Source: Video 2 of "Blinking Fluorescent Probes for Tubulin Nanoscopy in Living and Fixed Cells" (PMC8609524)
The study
The authors make small fluorescent probes for tubulin by joining taxane drugs, which bind microtubules, to the far-red dye HMSiR, which switches by itself between a dark and a fluorescent form. They test the probes in living and fixed cells with several super-resolution methods.

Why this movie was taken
It is raw data for single-molecule localization microscopy (SMLM). U-2 OS cells were fixed with glutaraldehyde, stained with 10 nM HMSiR-tubulin (probe 3: the taxane cabazitaxel, a C6 linker and HMSiR) and imaged without washing, with continuous 640 nm excitation in inclined (Hilo) illumination. Single panel, 20 frames per second, 4500 frames, about 225 s; clock printed in seconds. Scale bar 2 µm. The frames show magenta and white signal; the paper does not explain the colours, and the magenta may be an overlaid reference image of the same stain.

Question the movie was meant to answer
How does the probe's fluorescence behave in space and time in fixed cells during the recording?

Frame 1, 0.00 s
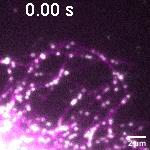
The specimen is the edge of a U-2 OS cell whose microtubules, hollow polymers of αβ-tubulin, have been locked in place by glutaraldehyde. They can no longer grow, shrink or slide, so changes in signal should come mainly from the probe. Its cabazitaxel end should bind the taxane site, known from other work to lie on β-tubulin facing the microtubule lumen. Its HMSiR end flips thermally between a closed, dark spirocycle and an open, fluorescent form; in related work the closed form dominates at neutral pH. With 10 nM probe left in the bath, molecules may also unbind and be replaced. The recording asks where, how often and for how long probes light up, and whether that lasts.

At the start, many probes are already emitting. In the thin periphery, bright spots sit like beads along curved, sparsely spaced microtubules, while the space outside the cell is nearly dark, as expected if free probe is mostly closed or diffuses too fast to form a spot. Each spot is probably one or a few open dyes. Toward the thicker cell interior, emitters overlap into a continuous glare, probably from denser microtubules plus out-of-focus signal. The fainter continuous filament trace may be an overlaid reference, so I would not read it as steady emission.

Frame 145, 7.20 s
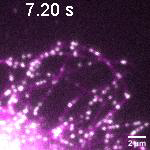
The bound probes are switching while the microtubules stay put. Over 7 s nearly every spot in the thin periphery is replaced, yet the new ones fall on the same curved filaments, so different sites along a fixed lattice are lighting up and no molecule need travel along it. Few spots last from one second to the next, which suggests emission usually ends within about a second, probably by ring closure to the dark spirocycle, with unbinding or bleaching also possible.

The short filament inside the arc, crowded with emitters at the start, lights strongly again around 6 s and is nearly dark by 7.2 s. Its return means either closed dyes reopened or bath probe filled vacant sites; this recording alone cannot separate these.

Spot density shows no clear decline. The faint filament trace persists between spots, consistent with a static reference. The interior stays too crowded to resolve single emitters.

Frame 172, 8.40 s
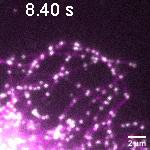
The probes keep switching stochastically on a lattice that does not move, and emission turns over faster than I first estimated. Along the outer arc most spots change within 0.4 s, so many bright periods probably last only a few tenths of a second before the dye closes, leaves or bleaches. Some last longer: a few sites on the short inner filament are lit at both 8.0 and 8.4 s, and one at the cell's outer corner is lit at every time checked. Those could be slow-closing dyes, or one site re-lit by a neighbour or a reopening.

The short filament stays almost free of spots until 7.6 s, then carries several by 8.0 s. A filament next to the bright interior is nearly spotless at 7.6 s and shows a row of emitters at 8.4 s. Such gaps and bursts fit independent molecules switching at random, without any change in the microtubule. Overall spot density holds.

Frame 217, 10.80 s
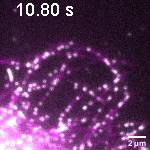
The probe is still exchanging emitters on a fixed microtubule network at about 11 s: the outer arc and the filaments inside it are re-sampled at new sites, with peripheral spots only slightly fewer than at the start. The interior glare, however, has already lost about a fifth of its brightness, the first sign that its bound probe is bleaching or entering long dark states. A row of spots along one filament near the cell interior is largely gone by 8.8 s, while a differently oriented row lights beside it. A partial row returns on the first by 10.8 s, so its binding sites remain usable.

A streak about 1.5 µm long at the left periphery stands out, seen at 10.4 s and brighter at 10.8 s. It is probably several overlapping open dyes on one short microtubule stretch. A probe aggregate or fragment settling there is possible.

The outer corner has been lit in every frame sampled since 5.2 s and has stayed within about 50 nm, whereas a typical spot is gone in tenths of a second. That fits one unusually long-lived open dye, or several dyes taking turns at almost the same site; position alone cannot separate them. Outside the cell only isolated faint spots appear, perhaps probe briefly stuck to glass, so bright emission still depends largely on microtubule binding.

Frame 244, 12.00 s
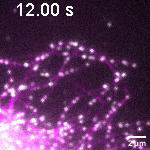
The probe's bright streak at the left periphery has broken up, which argues against my suggestion of an aggregate or fragment settling there. By 11.2 s only a shorter patch and a few spots remain, by 11.6 s the stretch is almost dark, and at 12.0 s two faint spots lie on the same line. That fits several dyes open together on one short microtubule stretch, then closing or leaving independently. Similar short streaks flare at 11.6 s on the left filament and near the interior, then reduce to separate spots, so such clusters recur.

Other sites show different lifetimes: of a row of emitters inside the arc at 11.6 s, two still shine at 12.0 s, through long bright periods or re-lighting. A microtubule extending beyond the arc's right side, sparsely lit at 10.8 s, now carries a row of spots. The outer corner remains lit. Averaged over a few seconds, peripheral spots are about a tenth fewer than at the start, a small loss that single frames hide.

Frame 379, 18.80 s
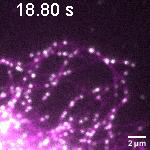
The probe continues to sample the fixed microtubules in short, uncoordinated bursts, but nearly 19 s of continuous excitation has begun to thin the emitters: peripheral spots are about a sixth fewer than at the start, probably through bleaching or long dark states. Streaks of emission 1 µm or more long flare at different times: on the right shoulder of the arc at 13.2 s, on a microtubule at the right periphery at 14.4 s, and on two inner filaments at 17.6 s. Each breaks into separate spots or fades by the next time checked. Chance overlap of open dyes remains likely, though a probe sliding along the lattice, or one-by-one rebinding nearby, could also elongate the signal.

The lower end of the short inner filament, lit at 12.0 s, carries two spots again at 18.8 s, so that stretch still binds probe. The right-periphery microtubule goes the other way and is nearly spotless at 18.8 s, probably a random lull. At the outer corner, the site lit since 5.2 s goes out at about 16.8 s, after more than 11 s; the emitter at 18.8 s sits about 0.5 µm away. So that corner held a long-lived dye or a tight cluster of them, and other sites nearby also bind probe.

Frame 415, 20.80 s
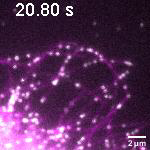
The probe is still switching independently along stationary microtubules, and this interval shows how fast a whole stretch can change. The long diagonal microtubule at the lower right is almost free of spots at 20.0 s, carries a row of emitters over roughly 5 µm at 20.4 s, and keeps mainly one bright spot at its upper end by 20.8 s. Its faint continuous trace outlasts the spots, consistent with a fixed reference; probably many dyes opened and then closed or left within a few tenths of a second.

The inner microtubule running up from the bright interior instead thins over about 1.5 s to two weak spots, a slower lull that may also be chance. The outer corner, dark at 20.0 s, is lit again at 20.8 s, while a short streak marks the tip of the microtubule extending beyond the arc's right side.

One correction: off-lattice emission is not always faint. A bright spot outside the arc's right side at 19.2 s is gone by 19.6 s, probably a probe briefly stuck to the glass. Peripheral emitters average nearly a fifth fewer than at the start, so the gradual loss continues beneath these bursts.

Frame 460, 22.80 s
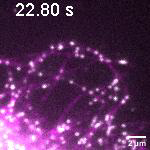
The probes keep lighting different stretches of the fixed microtubules, and this interval shows how much one snapshot can miss. Emitters extend from the lower end of the short inner filament toward the cell interior by 21.2 s, then flare there at 21.6 s. A row remains at 22.4 s, but mainly one bright spot at 22.8 s. The "short" filament is probably part of a longer, curved microtubule, or meets another one there. Another row, about 4 µm long, appears beside the bright interior at 21.6 s and is mostly gone by 22.8 s, probably marking a microtubule little sampled just before.

The arc's right shoulder, nearly spotless at 21.6 s, is relit by 22.4 s, so its binding sites remain usable. The microtubule extending beyond it has no clear spot near its tip at 21.6 s, then a bright streak at 22.8 s about 0.8 µm inward of the 20.8 s one, which fits several sites switching in turn. Peripheral spots now average about a fifth fewer than at the start, so individual stretches recover while the whole network slowly loses emitters.

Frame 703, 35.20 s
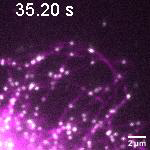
The probes keep firing independently on the fixed microtubules, and added over time their scattered emissions reveal filaments that one moment shows only in pieces. The short inner filament is sparsely lit at 31.2 s, but by 33.2 s a string of emitters follows it down from the arc and, after gaps, turns toward the left interior. This supports my suggestion that it belongs to a longer, curved microtubule or meets another there. By 35.2 s spots are scattered along it again.

The central diagonal microtubule, nearly spotless at 22.8 s, carries a row at 24.8 s and is almost empty again by 31.2 s. The arc's right shoulder bears a long row at 28.8 s but is mostly dark at 35.2 s. These unsynchronised cycles favour chance lulls over local bleaching of one stretch.

Beyond the cell, a spot at 31.2 s is absent at 33.2 s; a fainter one appears about 0.4 µm away at 35.2 s, probably a separate brief sticking to glass. After 35 s of excitation the network as a whole is losing emitters: peripheral spots average about 30% fewer than at the start, and the interior glare is about 40% dimmer. The remaining spots are nearly as bright and sharp as before, so fewer dyes are emitting rather than each emitting less.

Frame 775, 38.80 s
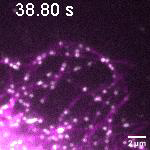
The probes are still switching independently on the fixed lattice, and their emissions now show that several microtubules cross at the short inner filament. At 35.6 s emitters line up over about 5 µm in a straight row that passes through the short filament and runs on to the left interior, marking a separate microtubule that crosses it. By 36.8 s only a few spots remain nearby, yet by 38.0 s emitters lie both on this straight path and on a curved one about 0.5 µm below it. Emitters also recur on a third path continuing straight down from the short filament, at 36.4 and 37.6 s. So the crossing holds a straight microtubule, a curved one and the short filament's own straight continuation, some of which may share a stretch.

The arc's right shoulder, mostly dark at 35.2 s, is relit, whereas the microtubule beyond it flares at 38.0 s and is dark by 38.8 s. The outer corner dims as a steeper neighbouring filament carries spots. A bright spot outside the cell at 35.6 s is gone by 36.4 s, consistent with brief sticking to glass. Peripheral spots change little within this interval but remain about 30% below the starting level.

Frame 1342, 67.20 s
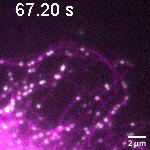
The probes are still re-sampling the fixed microtubules after 67 s of excitation. The paired straight and curved microtubules running from the short inner filament to the left interior show this best: they are almost spotless at 48.0 s and sparse through 62.4 s, but the straight one carries a long row again at 67.2 s. Reopening of bound dyes or replacement from the bath would explain this recovery; permanent bleaching of the whole stretch would not.

Other microtubules fire out of step. The lower-right diagonal flares at 48.0 s, a lower outlying microtubule at 43.2 s, and the arc's right shoulder at 57.6 s before going mostly dark by 67.2 s. At 62.4 s a slanting row of spots crosses the centre, marking a little-sampled filament that passes through the same crossing point.

The faint continuous trace keeps the same strength however many dyes fire along it, so it is a fixed reference, not current emission. The emitters themselves are clearly sparser: peripheral spots average a little over half the starting number, and the interior glare less than half. Local recovery therefore sits on a steady overall loss, probably from bleaching or long dark states.

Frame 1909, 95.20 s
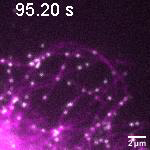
The probes still light fixed microtubules independently at 95 s, and the neighbouring curved and straight microtubules below the short filament take turns. Both are nearly dark at 72.0 s; the curved one carries a few emitters at 76.4 s, and by 81.2 s the pair is almost empty. The straight one flares as a streak at 86.0 s, and by 95.2 s few spots remain on either. Repeated recovery again requires reopened dyes or replacement probe, whose shares remain unresolved.

Emitters at 76.4 s extend the central diagonal microtubule into a bent path toward the right periphery, and partly recur there at 95.2 s, probably revealing a seldom-sampled microtubule or a crossing of two. The arc's right shoulder flares at 90.8 s, then keeps only a few spots. On the outlying lower-right microtubule, paired emitters at 90.8 and 95.2 s occupy different sites.

Several isolated spots inside and just outside the arc lack a filament trace, probably nonspecific sticking or rarely sampled microtubules. Averaged over a few seconds, peripheral spots have fallen again since 67.2 s, to about half the starting number, whereas spots outside the cell are as frequent as at the start. The loss is therefore specific to probe on the microtubules, not a weaker laser or a lost focus.

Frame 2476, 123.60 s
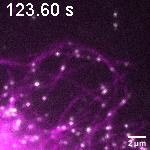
The probes still sample the fixed microtubules independently after nearly 124 s of excitation, and recurring emission strengthens the case for a bent microtubule path in the periphery. Emitters link the upper end of the central diagonal microtubule to the arc's right side at 109.6 s and again at 119.2 s. By 123.6 s mainly a close pair remains on it. A second row, parallel to the diagonal, appears at 100.0 s and roughly recurs at 119.2 s, probably marking another seldom-sampled microtubule.

The arc's right shoulder carries rows at different sites from 104.8 to 114.4 s, then thins. That could be a longer run of chance bursts or locally abundant probe. The short filament's upper end is lit at nearly the same place at 95.2, 114.4 and 123.6 s, through reopening, rebinding or a neighbouring dye.

Two spots appear well outside the cell at 123.6 s, probably probe sticking to glass. Peripheral emitters now average about 45% of their starting number, and the rich-looking frame at 119.2 s holds scarcely more than this one, so the sparseness is a sustained loss, probably bleaching or long dark states. It is slowing, with only a small fall since 95.2 s.

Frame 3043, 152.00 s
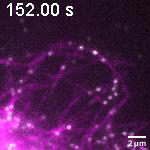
The probes still exchange emission independently along the fixed microtubules at 152 s. Emitters again link the central diagonal microtubule's upper end to the arc's right side at 147.2 s. By 152.0 s, a string of about five instead hooks inward from the arc's right side over roughly 3 µm, probably marking a neighbouring microtubule. The diagonal itself carries a short row at 133.2 s but is almost bare at 152.0 s.

The short filament's upper end, dark at 133.2 and 142.8 s, is relit at 147.2 and 152.0 s near its earlier position. This argues against one continuously open dye and fits reopening, rebinding or a neighbouring dye.

The slow loss of emitters continues: peripheral spots average about 40% of the starting number, and the frame at 152.0 s is also a chance low point. Near the interior, resolvable spots are slightly fewer at 142.8–152.0 s than at 128.4 s and the underlying glare is dimmer, as expected if bound probe is bleaching or staying dark longer than it is replaced. A bright spot outside the arc at 147.2 s is gone at 152.0 s, probably brief sticking to glass.

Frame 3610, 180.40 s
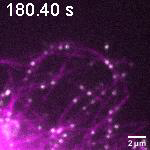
The probes near the cell interior still give rich moments, although their average number has not recovered. Many separate emitters surround the left interior at 156.8 s and again at 175.6 s. Along the interior's margin, one microtubule carries a row at 156.8 s, has few spots at 161.6 s, then shows a row about 5 µm long at 175.6 s. Reopened dyes or bath replacement must be keeping these sites supplied. Averaged over a few seconds, however, resolvable interior spots are no more numerous than at 152 s, and peripheral ones stay near 40% of their starting number, so the earlier loss persists while its rate has become small.

The short filament flares as a streak at 161.6 s and a string by 166.4 s, but is nearly dark by 175.6 s. Meanwhile emitters mark its leftward bend at 171.2 and 175.6 s, and two more lie there at 180.4 s, fitting the curved microtubule that meets it.

The inward hook is gone by 156.8 s. Past the central diagonal's upper end, a steep row at 166.4 s recurs at 180.4 s at nearly the same sites, probably marking a crossing microtubule. A new bright spot outside the arc is probably probe on glass.

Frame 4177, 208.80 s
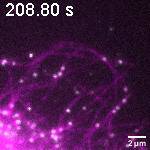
The probes still light the fixed microtubules independently at 209 s, near the end of the recording, so reopened dyes or bath replacement still supply emitters. They have not kept up with the loss, because peripheral spots average only about a third of the starting number. The arc shows how unevenly the remaining emission falls: emitters crowd its top at 194.4 and 199.2 s and its right side at 204.0 s, yet by 208.8 s it is almost bare, with one clear spot on the right shoulder. With so few emitters per stretch, such bare moments are expected by chance, and this one follows a rich moment by under 5 s. The short filament's upper end is relit meanwhile, and the right-periphery microtubule carries a row at both 204.0 and 208.8 s.

Below the curved microtubule's leftward bend, emitters recur along a path about 1.5 µm long toward the interior, in every frame checked, at shifting sites. They probably mark a microtubule branching from view there or crossing, rather than one long-lived dye.

The bright spot outside the arc at 180.4 s is gone by 185.2 s, again fitting brief sticking to glass.

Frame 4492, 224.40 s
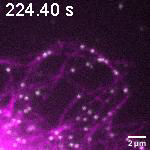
The probes are still lighting the fixed microtubules in the last second of the recording, so reopening or bath replacement sustains emission through about 224 s of excitation, though at a much lower level: peripheral spots average about 30% of the starting number. The arc settles the previous question: nearly bare at 208.8 s, it carries clusters on its top and right side at 211.2 s and a row on its left shoulder at 216.8 s. It is almost empty again at 222.0 s, then relit on both shoulders by 224.4 s, so its bare moments are lulls within the overall decline.

The short filament goes the other way, repeatedly lit until 222.0 s but bare at 224.4 s, with only its faint trace left. Emitters below the leftward bend still recur at shifting sites, strengthening the case for a microtubule there.

Several spots between the central and lower-right diagonals now lack a clear trace. Three form a slanting line, perhaps a rarely sampled microtubule, though nonspecific sticking is possible. Emission outside the cell stays sparse and as frequent as at the start, so most probe signal remains tied to the cell's microtubules and the loss belongs to that bound probe.

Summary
The probe lights a microtubule network that glutaraldehyde has locked in place, so changes in signal come from the probe. Cabazitaxel should hold it at the taxane site on β-tubulin (PMC10049219) while HMSiR flips between a dark closed form and an emitting open form. Unbinding, replacement from the bath and bleaching may add to the turnover. Beyond chance re-lighting, only about 18% of spots persist after 0.4 s and about 5% after 0.8 s, so a typical bright period lasts roughly a quarter of a second. Stretches flare and fall dark out of step: the lower-right diagonal fills at 20.4 s and empties by 20.8 s, and the arc is nearly bare at 208.8 s but relit at 211.2 s.

Beneath this flicker the emitters thin steadily. Peripheral spots average about 110 per frame at the start, 77 at 35 s, 53 at 95 s and 34 at the end. The fall follows a time constant of about 70 s, nearing a plateau at about a third of the start, and the interior's glare fades faster. Spots outside the cell stay equally frequent, and single spots keep their sharpness and most of their brightness, so the loss belongs to probe on the microtubules and not to focus or laser.

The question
In space, the answer is clear: emission follows the microtubules, with under one spot per frame outside the cell, and added over time it draws the network, including several microtubules crossing at the short inner filament. In time, it shows brief, independent emission that revisits the same stretches (8.0–8.4, 20.0–20.8 and 208.8–224.4 s) and lasts to the end at about 30% of the starting density. The movie cannot separate ring closure from unbinding or bleaching, and the quarter-second estimate comes from frames 0.4 s apart. The faint continuous trace is a fixed overlaid reference, so its persistence says nothing about probe stability.

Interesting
1. Emitters thin, then level off. An initially bound pool may bleach or enter long dark states until reopening and bath exchange sustain a lower level; the unchanged sticking outside the cell suggests the bath is not exhausted. I am sure of the thinning, unsure of the cause. Test: vary laser power, pause illumination, and compare washed with unwashed cells.

2. Flares over 1–5 µm (20.4, 35.6 s) look cooperative but are probably chance. Across the movie, emitters more than about 0.7 µm apart light independently, and a spot does not make nearby sites likelier to light 0.4 s later, so I find no sign of sliding or local rebinding on that scale. Faster or shorter movements remain untested. Test: track single emitters at 20 frames per second.

3. Bright periods near 0.25 s are long beside the roughly 10 ms reported for related HaloTag-bound blinking dyes in fixed cells (PMC13167466), though conditions differ. The taxane site may slow ring closure, or a spot may merge several reopenings. A few sites last about 10 s: the outer corner from 5 to 16 s, and isolated spots off the microtubules at 136–146 and 188–199 s, probably stuck probe. Confidence is moderate. Test: image faster, and add excess unlabelled cabazitaxel, which should remove only the specific spots.

